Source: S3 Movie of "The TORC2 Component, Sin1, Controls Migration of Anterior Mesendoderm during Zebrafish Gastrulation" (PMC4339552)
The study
The authors lower the level of Sin1, a core component of the TORC2 kinase complex, with a translation-blocking morpholino in zebrafish embryos, and test what this does to cell migration during gastrulation, especially in the prechordal plate, the anterior-most axial mesoderm.

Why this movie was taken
It is the sin1 morpholino half of a pair; the other movie shows a control-morpholino embryo. One live Tg(-1.8gsc:GFP) embryo is imaged in the first half of gastrulation. Histone-2B-mCherry (red) marks nuclei; GFP (green) marks prechordal plate cells, and in this line also notochord and dorsal endodermal cells. Green is not visible in the first frame supplied. Z-stacks were taken every 2 min on a spinning disk microscope and nuclei tracked in 3D in Imaris, with manual correction. White dots appear to be tracked nuclei and coloured lines their tracks; the colour code is not stated. Single 3D view in a white bounding box; the viewing angle differs between first and last frames. The clock, cut off at the edge, runs from 0:00:00 to about 0:30:02. Scale bar 20 µm.

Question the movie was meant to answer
How do individual prechordal plate cells move, in speed and direction, in an embryo injected with sin1 morpholino?

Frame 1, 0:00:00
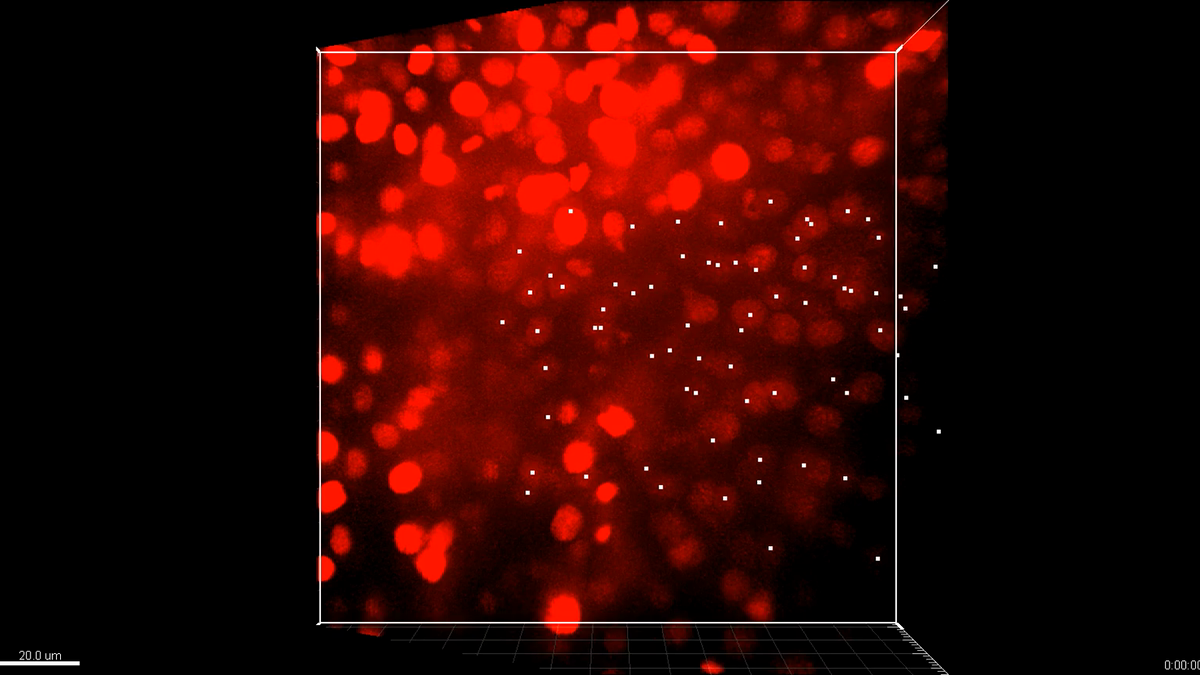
The embryo is in the first half of gastrulation, when prechordal plate cells, the leading part of the axial mesoderm, have normally internalised at the dorsal margin and crawl toward the animal pole between the yolk cell and the overlying epiblast. Other zebrafish work shows them moving as a cohesive group: actin-rich protrusions provide traction, while E-cadherin contacts hold neighbours together and help orient them. TORC2 can feed into this machinery through Akt, PKC and Rac-dependent actin control, and needs Sin1 to assemble and recognise substrates. Lowering Sin1 therefore tests whether cells keep their speed, their heading, or both.

At time zero, H2B-mCherry shows a crowded, multilayered tissue of mostly rounded nuclei. The several dozen nuclei picked for tracking form a broad field, mostly among dimmer nuclei; these probably lie deeper, though uneven reporter levels could also explain the difference. Brighter nuclei crowd along one side of this field and are largely untracked; they may belong to overlying layers. With gsc:GFP not visible, this frame cannot confirm which nuclei are prechordal plate, nor reveal protrusions or cell contacts. No tracks have accumulated, so neither a migration defect nor the direction of the animal pole can be read yet.

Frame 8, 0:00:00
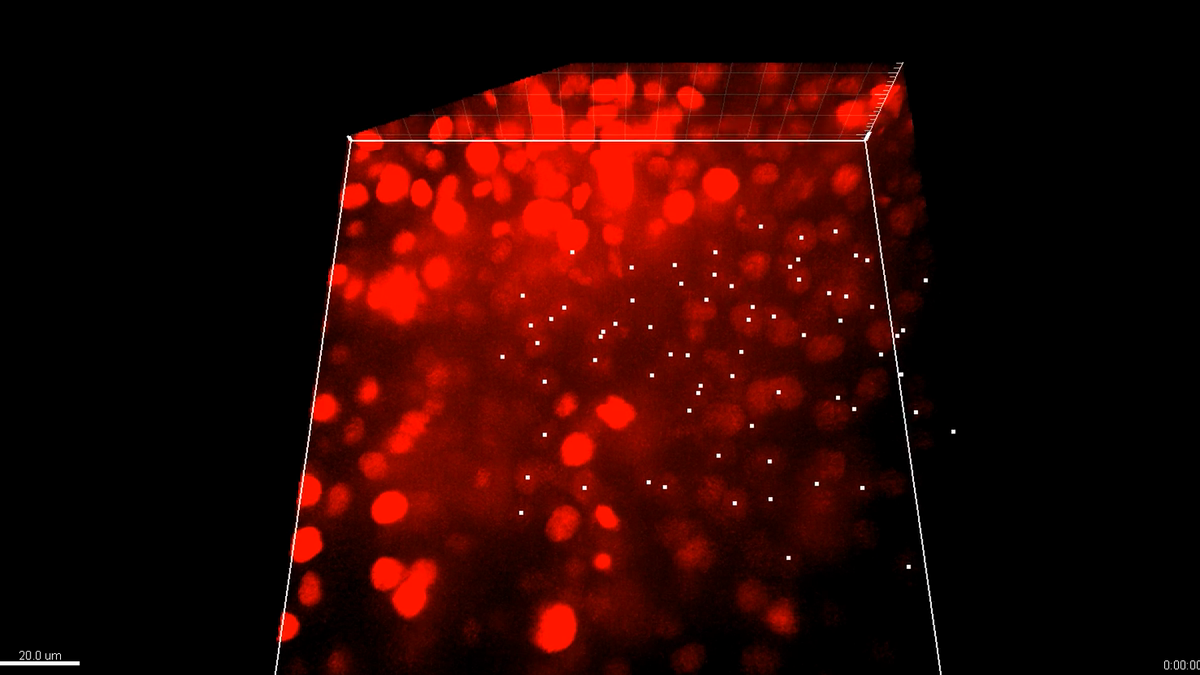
The embryo has not advanced over this interval. The clock stays at 0:00:00, so every shift comes from tilting the same 3D volume, and nothing can be said yet about the speed or heading of the sin1-morphant cells.

The tilt does show how the cells are arranged at the start. Nuclei slide past one another by different amounts, as expected of tissue several cells deep. One tracking mark that overlay a bright H2B-mCherry nucleus now separates from it, so it probably belongs to another cell in line with it at a different depth. Bright nuclei also shift unequally among themselves, so they occupy several depths. This weakens my earlier suggestion that dimness marks deeper cells; uneven reporter levels probably contribute too.

Tracked and untracked cells are therefore not cleanly separated by brightness, and gsc:GFP is still not visible to establish which are prechordal plate.

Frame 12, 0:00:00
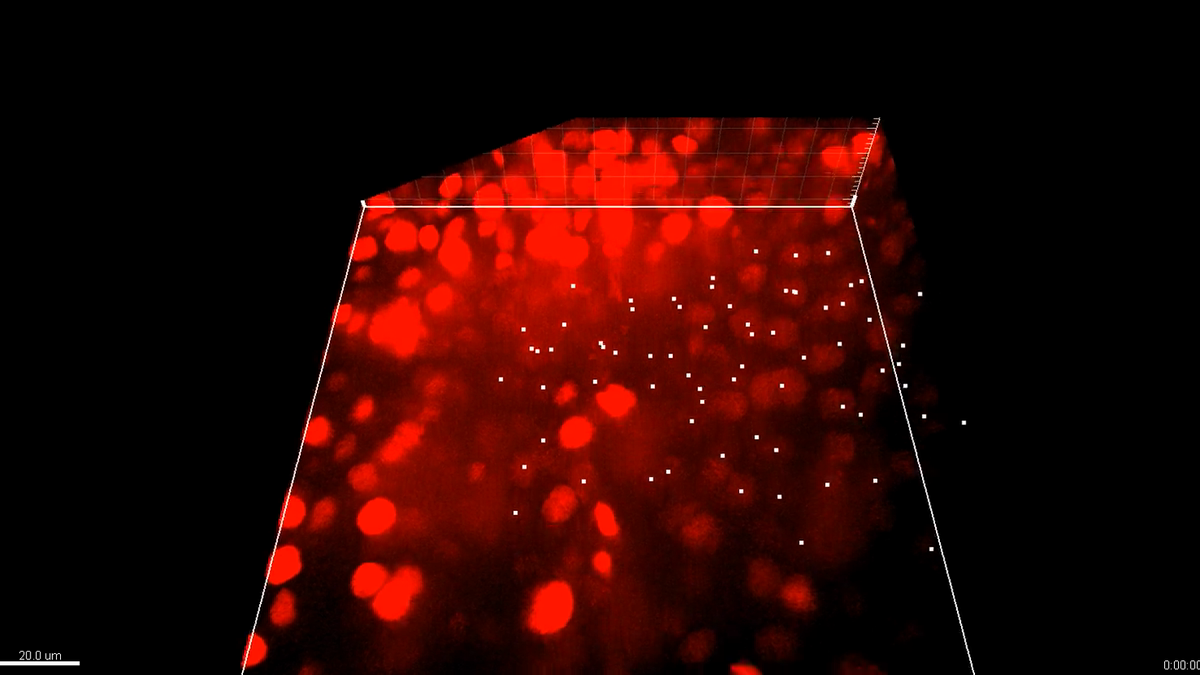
The embryo is still at its starting moment: the clock stays at 0:00:00 and no tracks have grown, so the continued tilt says nothing yet about how the sin1-morphant cells migrate.

The new angle does suggest that the tracked cells form a layer several cells thick. Neighbouring tracked nuclei shift by clearly different amounts, and some that looked separate now almost overlap, so they must lie at different depths. Several also slide past nearby bright H2B-mCherry nuclei, which supports the earlier view that tracked and untracked cells overlap in projection at different depths. In other zebrafish work the prechordal plate is a compact, multilayered group, so this arrangement would fit, but gsc:GFP is still not visible to confirm identity.

Depth matters for what follows: cells next to the yolk and cells within the group may have different contacts and traction, so speed and heading need to be measured in 3D.

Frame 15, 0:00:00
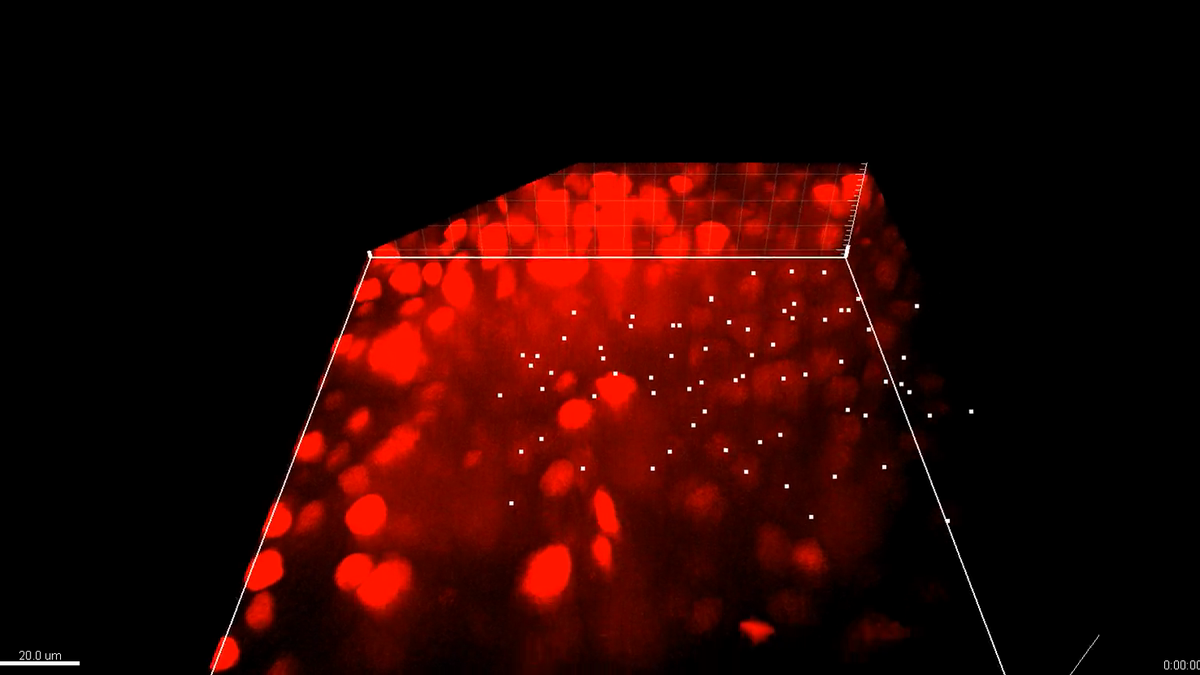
The embryo is still at its first time point: the clock reads 0:00:00, no tracks have grown, and the tilt carries every nucleus with it. The sin1-morphant cells have therefore shown no migration yet, fast or slow, straight or wandering.

The tilt again supports a tracked population several cells deep. Two closely paired tracked cells pass each other and reverse their order, and another tracked position slides onto the edge of a bright H2B-mCherry nucleus it was clear of before. Without elapsed time, these are cells at different depths coming into line, not neighbours exchanging places or making contact. Crowded bright nuclei likewise merge in projection, so their apparent clumps cannot be read as tight cell adhesion.

If Sin1 loss weakens traction or orientation, as TORC2's links to actin control suggest, it should appear only once the tracks lengthen. gsc:GFP remains invisible, so prechordal plate identity is still unconfirmed.

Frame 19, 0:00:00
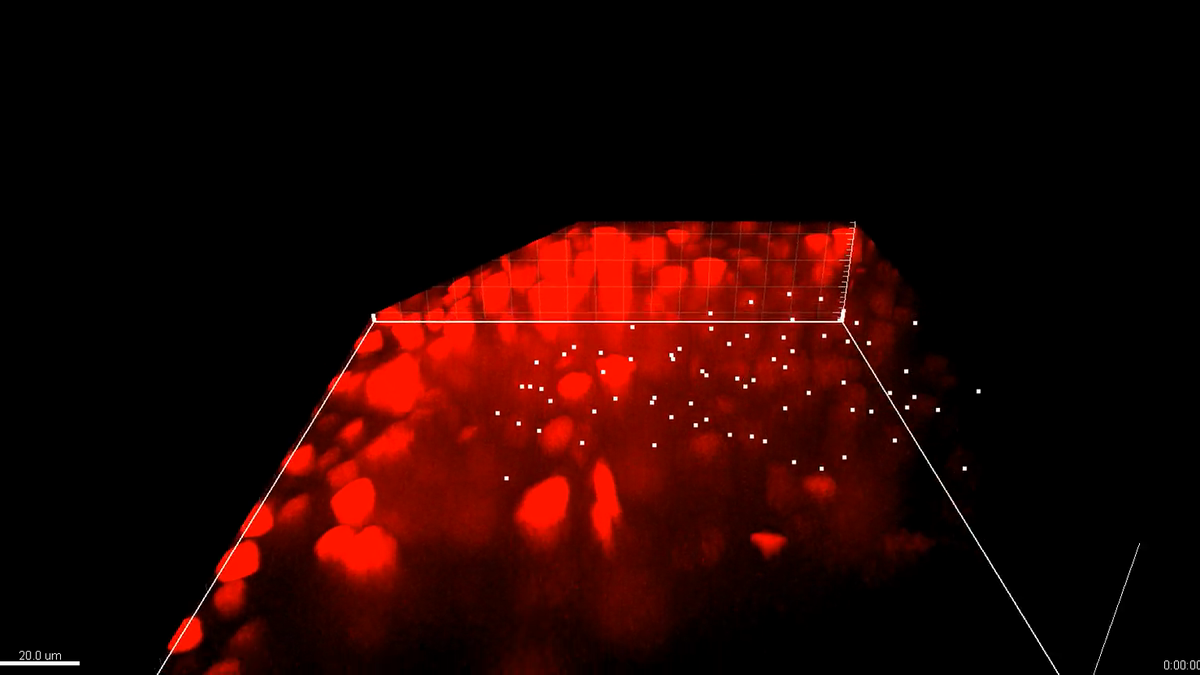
The sin1-morphant embryo remains at its first time point: the clock reads 0:00:00 and no tracks have grown, so this further tilt still shows no migration.

The steeper view does suggest that the tracked cells lie in a different layer from the central bright nuclei. Their marks slide past those H2B-mCherry nuclei in a consistent direction, including one that crosses a bright nucleus and emerges on its other side. This partly restores my first idea of separate layers, although brightness alone does not define them. The tracked field also foreshortens into a shallower band, as a sheet broader than it is thick would. An internalised mesodermal layer beneath the epiblast would probably look like this, but without visible gsc:GFP neither prechordal plate identity nor which layer is deeper is settled.

Two bright nuclei merge into one elongated profile, but with no time elapsed this is overlap in projection, not division, fusion or cell elongation.

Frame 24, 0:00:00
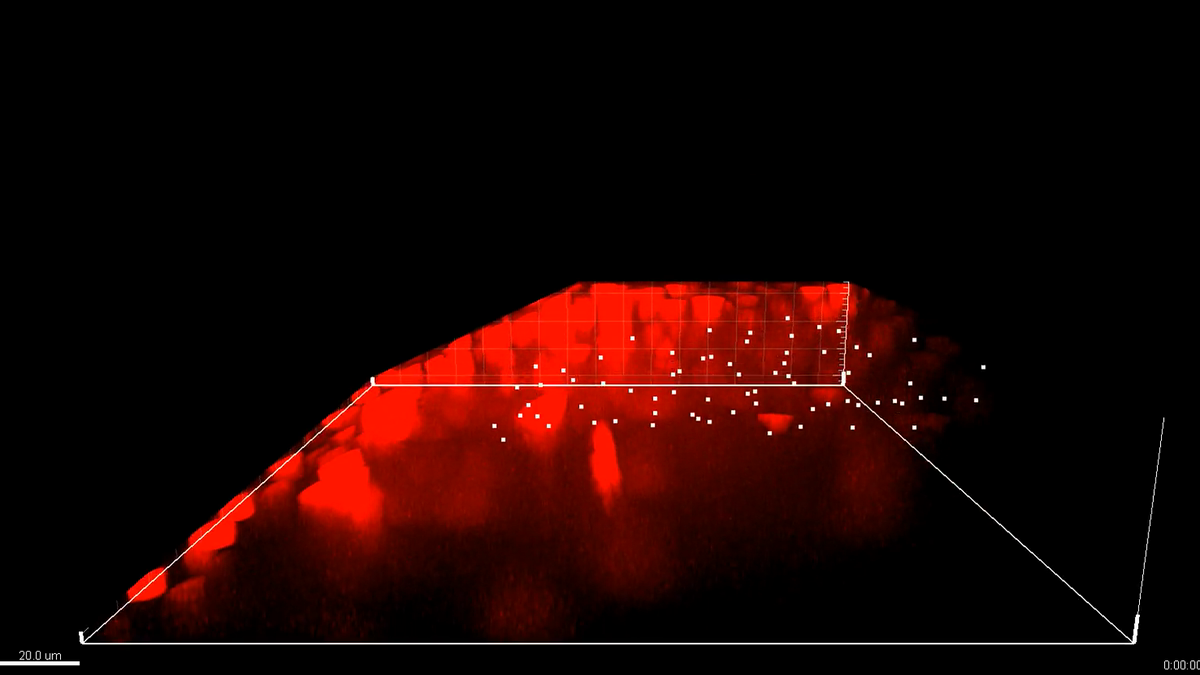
The sin1-morphant embryo is still at its first time point, with the clock at 0:00:00 and no tracks grown, so its cells have yet to reveal any migration.

The nearly side-on view strengthens the case that the tracked cells occupy a broad, shallow layer: their field flattens further, yet keeps enough thickness for several tiers of cells. A compact, multilayered prechordal plate could look like this, but gsc:GFP is still not visible. A large, bright H2B-mCherry nucleus that lay clear of most tracked cells now overlaps several of them, while its elongated neighbour shifts much less. These two untracked cells therefore probably lie at different depths, so bright nuclei do not all form one layer. The larger, sparse nuclei could belong to the enveloping layer or yolk syncytial layer, but this view cannot distinguish them.

The crowded nuclei appear as tall columns, but poorer resolution along depth can stretch them, so this is not evidence of columnar or polarised cells.

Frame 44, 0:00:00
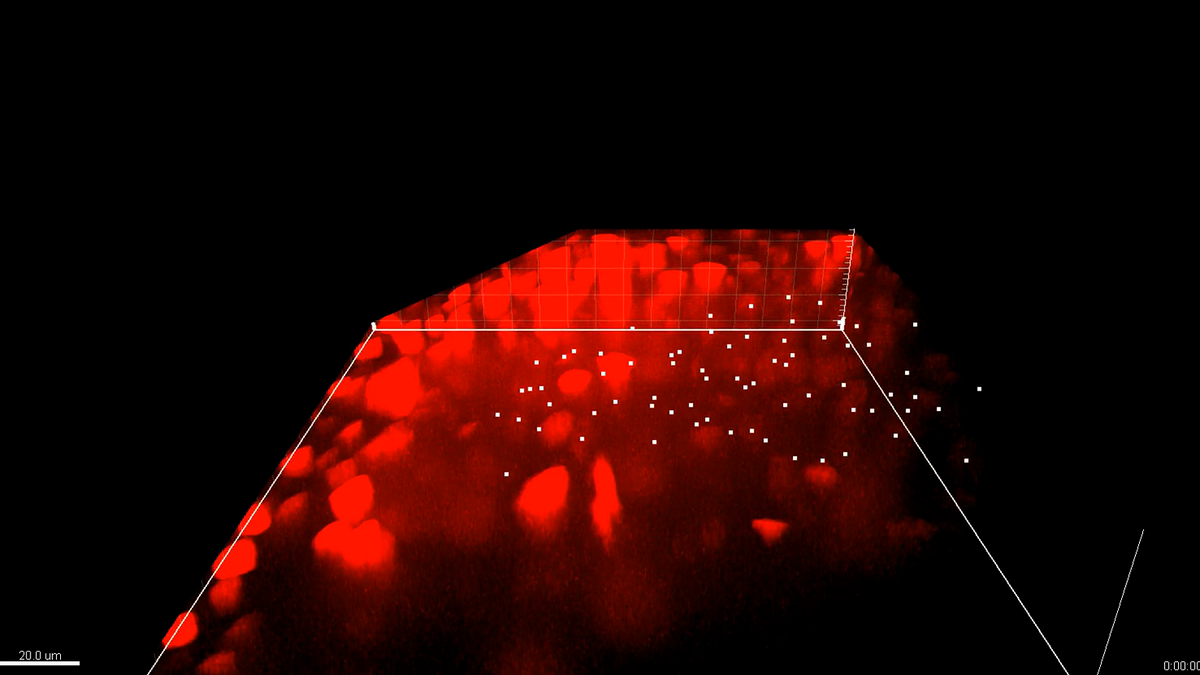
The sin1-morphant embryo is still at its first time point, with the clock at 0:00:00 and no tracks. The cells have shown no migration: the view swings to almost edge-on and back, and the nuclei return to the same relative positions.

Near edge-on, the tracked cells spread through much of the displayed tissue depth, among bright H2B-mCherry columns. My earlier "broad, shallow layer" was therefore too strong, since tilting flattens the whole volume and perspective mixes depth with distance. The tissue also ends in a perfectly straight slope on the side away from most tracked cells. This is probably a cut through the rendered volume rather than the embryo's curved surface, so some overlying cells may be hidden. A multilayered internalised mesoderm remains plausible, but gsc:GFP is still not visible to identify prechordal plate.

As the view opens again, part of the columnar mass resolves into separate, rounder nuclei, and the large bright nucleus clears the tracked cells to lie beside its elongated neighbour. This supports overlap and depth stretching rather than columnar cells. Broad, faint patches beyond the tracked field could be yolk syncytial nuclei, but out-of-focus light is equally likely.

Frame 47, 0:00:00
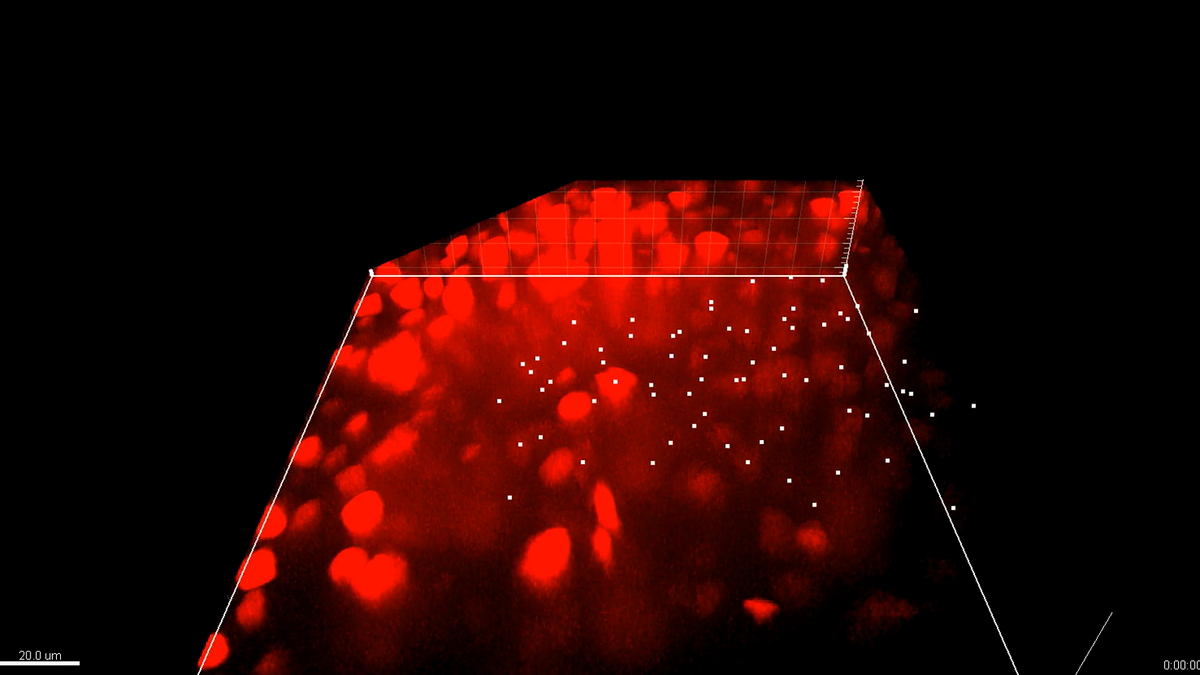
The sin1-morphant embryo is still at its first time point: the clock reads 0:00:00 and no tracks have grown, so its cells have shown no migration while the view tilts open again.

The new angle splits the elongated H2B-mCherry profile into two bodies, an upper, longer one and a smaller one below. The "elongated neighbour" in my last notes was therefore probably two nuclei stacked along the line of sight, as the earlier merging suggested. Without elapsed time this is not a division, and the stretched shape is no evidence of a polarised, migrating cell.

The tracked cells spread back into a broad field as foreshortening eases, and several slide toward or across a pair of bright nuclei that they lay above or beside before. This again fits tracked and untracked cells at different depths. gsc:GFP remains invisible, so prechordal plate identity and the effect of Sin1 loss on speed or heading are still open.

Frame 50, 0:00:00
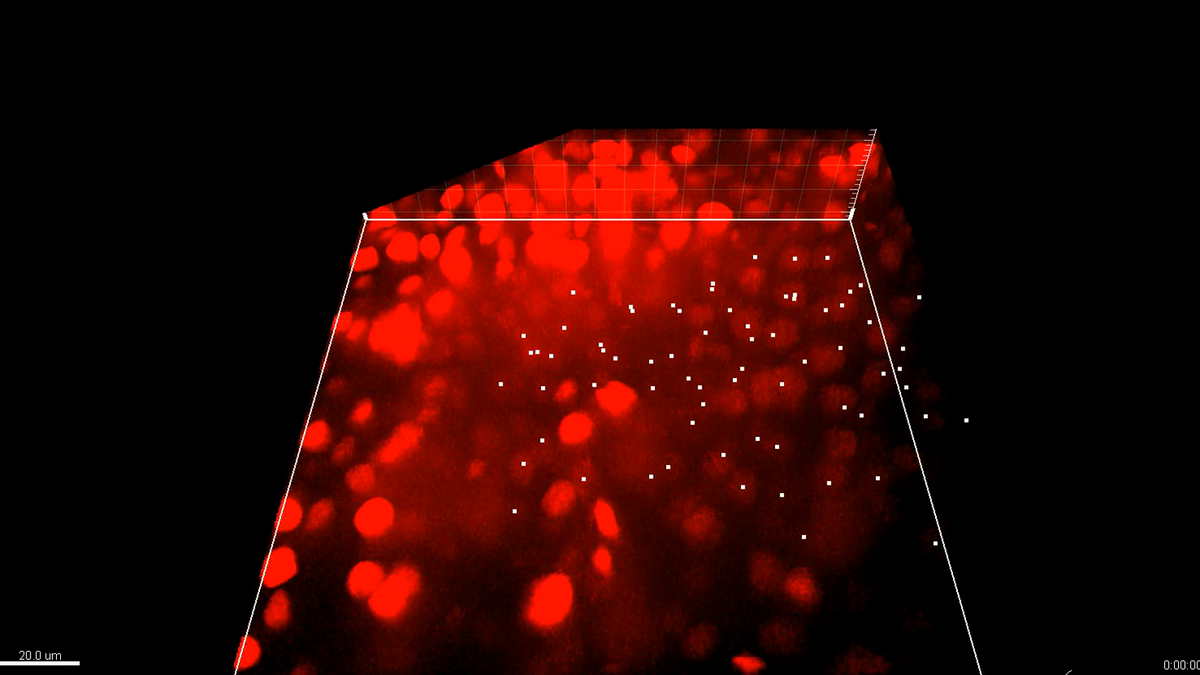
The sin1-morphant embryo is still at its first time point, with the clock at 0:00:00 and no tracks, so its cells again show no migration while the view tilts further open.

The tilt does help decide which nuclei belong to the tracked population. The tracked mark that lay over a bright H2B-mCherry nucleus slides clear of it, so that cell only shared a line of sight with the nucleus. The tracked marks now fall mostly among dim, rounded nuclei, which resolve better here, favouring a tracked population largely distinct from the large bright cells. Their dimness could reflect greater depth or less reporter.

The elongated profile and its smaller partner now stand apart as two nuclei, which strengthens the stacking explanation, and a lobed bright mass nearby also opens into two. With no time elapsed, neither is a division. gsc:GFP is still not visible, so prechordal plate identity and the effect of Sin1 loss remain open.

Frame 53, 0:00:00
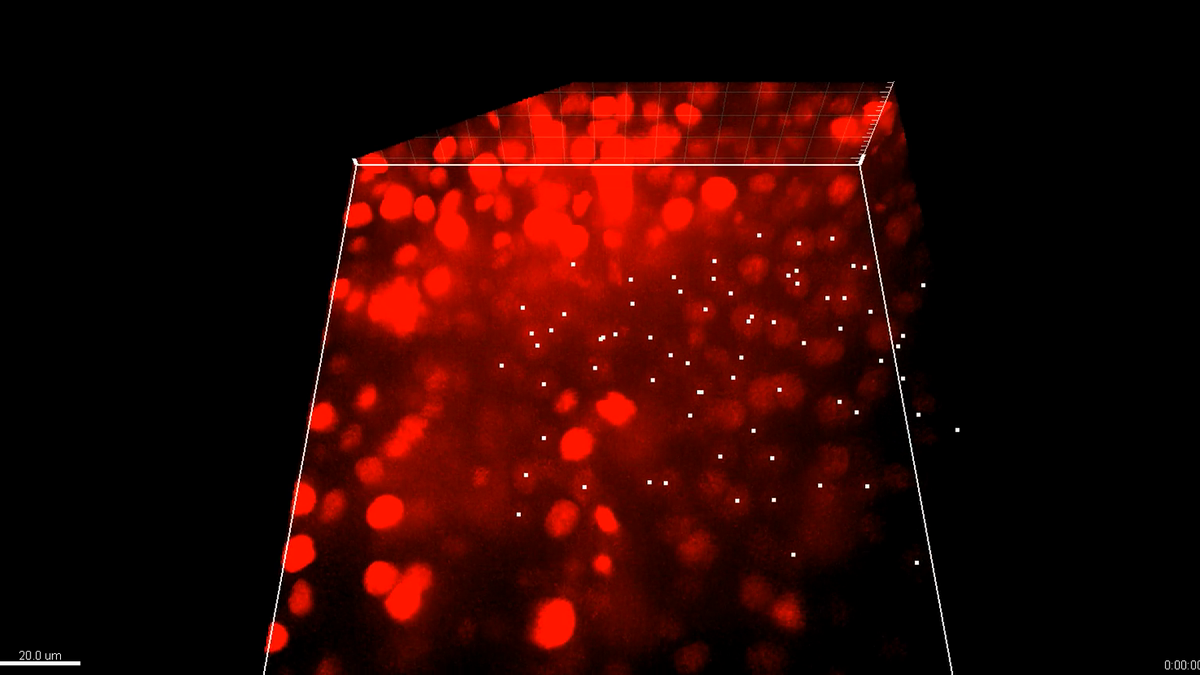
The sin1-morphant embryo is still at its first time point: the clock stays at 0:00:00 and no tracks have grown, so its cells show no migration while the same volume tilts further open.

The tilt adds evidence for depth within the tracked group. Two tracked cells that nearly coincided now separate, while two others come almost into line; these changes are neither dispersal nor new contact. The central bright H2B-mCherry nuclei also shift relative to nearby tracked marks, and one mark beside a bright nucleus draws clear of it. Those cells therefore probably sit at a different depth and are not the ones tracked, which agrees with the last note. Lying among dim nuclei in projection does not by itself match a mark to a particular nucleus, so dimness remains a weak guide to identity.

gsc:GFP is still not visible, leaving prechordal plate identity unconfirmed and the effect of Sin1 loss on speed and heading untested.

